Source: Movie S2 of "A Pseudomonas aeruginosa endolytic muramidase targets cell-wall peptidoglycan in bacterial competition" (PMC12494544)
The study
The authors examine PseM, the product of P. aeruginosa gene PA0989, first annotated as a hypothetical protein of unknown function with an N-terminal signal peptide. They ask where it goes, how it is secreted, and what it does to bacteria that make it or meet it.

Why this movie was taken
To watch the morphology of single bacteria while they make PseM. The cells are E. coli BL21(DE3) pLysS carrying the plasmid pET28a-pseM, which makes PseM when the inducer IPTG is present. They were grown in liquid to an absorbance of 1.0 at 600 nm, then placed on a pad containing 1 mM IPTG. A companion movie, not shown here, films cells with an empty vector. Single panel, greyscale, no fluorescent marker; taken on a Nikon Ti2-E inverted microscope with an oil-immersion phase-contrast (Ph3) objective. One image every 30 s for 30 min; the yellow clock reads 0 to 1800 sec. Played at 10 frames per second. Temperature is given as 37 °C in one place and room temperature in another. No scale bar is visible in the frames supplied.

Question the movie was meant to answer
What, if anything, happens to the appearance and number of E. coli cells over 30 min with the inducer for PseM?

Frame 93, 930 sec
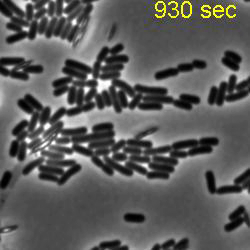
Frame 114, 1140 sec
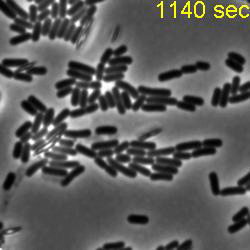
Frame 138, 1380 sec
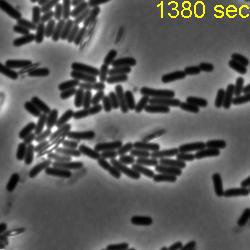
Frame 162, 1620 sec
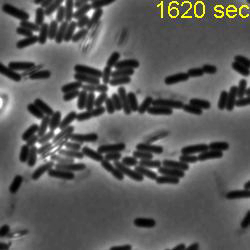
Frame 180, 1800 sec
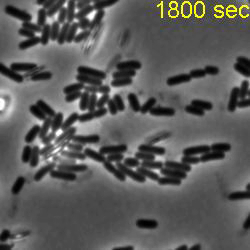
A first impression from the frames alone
Non-growing cells rupture explosively: lysis without measurable elongation. Frames: dense rods lose their contents within one or two 30 s images from about 840 s (at least 22 by the notes' count), yet the isolated rod and chain lengthen by at most about 4% in 30 min. Established: lysis from blocked wall synthesis generally needs growth, and T7 lysozyme reaches the wall when the inner membrane is breached. Inference: the killing is more like direct membrane opening, with pLysS lysozyme perhaps destroying the wall, than like inhibited wall synthesis. The visible rupture may therefore partly depend on the strain, with the primary PseM injury being milder or earlier than it looks. The empty-vector companion is also stalled but does not lyse, so the stall alone is not the cause.

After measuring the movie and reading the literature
Stalled bacteria burst as rods without lengthening
In one movie, E. coli induced to make the wall-cutting toxin PseM burst, mostly within about 30 seconds, while still rod-shaped and barely longer than at the start; direct cutting of the wall can explain this without a separate membrane hole.

What cannot be tested here comes first: there is one PseM movie, no live movie without pLysS, no inactive-mutant movie and no membrane dye. The rupture is seen; its cause is inferred.

The rupture is real. From about 13.5 minutes, individual rods lose their contents between one 30-second image and the next. Detection finds 18 to 21 losses, some of them edge fragments, against none in the empty-vector movie, where it recovers eight of eight artificially erased cells. The reader's count of at least 22 is not reproduced. All 14 victims viewed are rods in one image and ghosts or background in the next; of 12 grey-level traces, one dims slightly early and one keeps much residue. Ghost-like cells are already present at time zero.

The cells scarcely grow. The isolated rod and chain lengthen by about 2-4% in half an hour. These are survivors, so I tracked victims backwards. None of 12 usable victims lengthened by more than 1% in the last five minutes. Over the whole movie eight of 12 stayed within 3%; the others gave +6.9, +4.0, -4.7 and -7.9%, mostly packed cells. Ten of 11 readable widths stayed steady; one cell read wider after its neighbour burst. The control is stalled too (-0.5 and -1.3%), with a method that recovers imposed stretches.

The first reader's explanation does not follow. Absence of growth argues against blocked wall synthesis, but an enzyme that cuts finished wall needs no growth. The paper shows that purified PseM digests peptidoglycan, that toxicity requires export, and that a mutant at similar level loses hydrolase activity and toxicity in the same pLysS strain. Fixed PseM cells without pLysS are also permeable. I put muramidase action at about 0.8 and direct membrane opening at about 0.05. T7 lysozyme might still hasten the final burst, at about 0.12-0.15.

What remains mildly unusual is the shape. The nearest paper, a Vibrio muramidase effector in BL21 at the same frame interval, sees rods become spheres before bursting; excess lytic transglycosylases also round cells. Membrane opening plus endolysin makes spheres as well, so rod-shaped bursting does not favour a membrane hole. Any rounding here must be shorter than about 30 seconds.

The source paper reports lysis and shows it in Fig 2A but, in what I read, does not measure elongation, burst time or prior shape. This is a modest variant of known wall-hydrolase lysis. Faster imaging with and without pLysS, beside the inactive mutant, would decide.

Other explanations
1. Direct inner-membrane opening by PseM, with T7 lysozyme then destroying the wall (first reader). For: abrupt loss from unchanged rods; pLysS present. Against: purified muramidase activity; toxicity lost with hydrolase activity. No growth excludes only synthesis inhibition, not wall cutting. Untested by dye. About 0.05.
2. PseM cuts the wall first and T7 lysozyme speeds the final burst. For: plausible; could help explain absent rounding; PseM cells without pLysS remain rods in Fig 2B/S2, though fixed and at 0.1 mM IPTG. Against: not needed; untested. Compatible with the best explanation; about 0.15 that it contributes materially.
3. Inhibited wall synthesis: against, 0 of 12 victims lengthen before bursting and no bulges seen. <0.05.
4. Export overload by any signal-peptide protein: against, PseM-M at comparable whole-cell level is tolerated; for, its export was not shown in what I read. About 0.05.
5. Another enzymatic activity of PseM (authors' ADP-ribosylation speculation): no evidence seen. About 0.05.
6. Pad, light or general stall alone: against, one stalled control movie has 0 losses; but it is a different, differently packed field. <0.03.
7. Cells moving or leaving focus: against, in-place ghosts beside sharp neighbours. <0.03.

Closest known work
Nearest: PMC9927483 (opened): periplasmic muramidase effector VgrG3cp in E. coli BL21, imaged every 30 s on low-salt LB pads. Same: division blocked, cells burst (17 of 90 by 3 h). Differs: rods become spheres, enlarge and depolarise first; catalytic-mutant control grows. Left as new: bursting from unlengthened rods with no resolved rounding, in a stalled preparation.
PMC10139938 (opened): periplasmic lytic transglycosylases MltA/MltB; wall cutting causes lysis, but cells round and enlarge over 1-3 h.
PMC8372035 (opened): beta-lactam lysis with bulging after about 1 h and explosive lysis minutes later; some cells bulge and lyse within one time step.
PMC12162936 (opened): T4 holin plus endolysin in a pLysS-t4l strain gives spherical cells, so absent rounding does not favour membrane opening.
PMC8231862 (opened): protein E lysis improved by pLysS; authors credit higher protein E expression.
PMC7811202 (opened): amidase effector Tae suppresses only actively growing E. coli and enlarges cells; a contrast.
PMC11893102 (opened): TseP amidase-lysozyme effector; no comparable E. coli lysis movie in passages read.

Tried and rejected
Survivors' growth as proof for victims: replaced by tracking victims. One victim (1710 s, +38.6%) was a tracking jump to a neighbour and dropped; one packed victim's width (1680 s, 4.3->2 px) was not trusted. Drift removed; repeated frames removed. Detector blindness in the packed control excluded by 8 of 8 implanted losses. The reader's count of at least 22 not reproduced. Search for PA0989/PA0990 found no other relevant paper; searches for T7 lysozyme as a cause of lysis found no direct test.

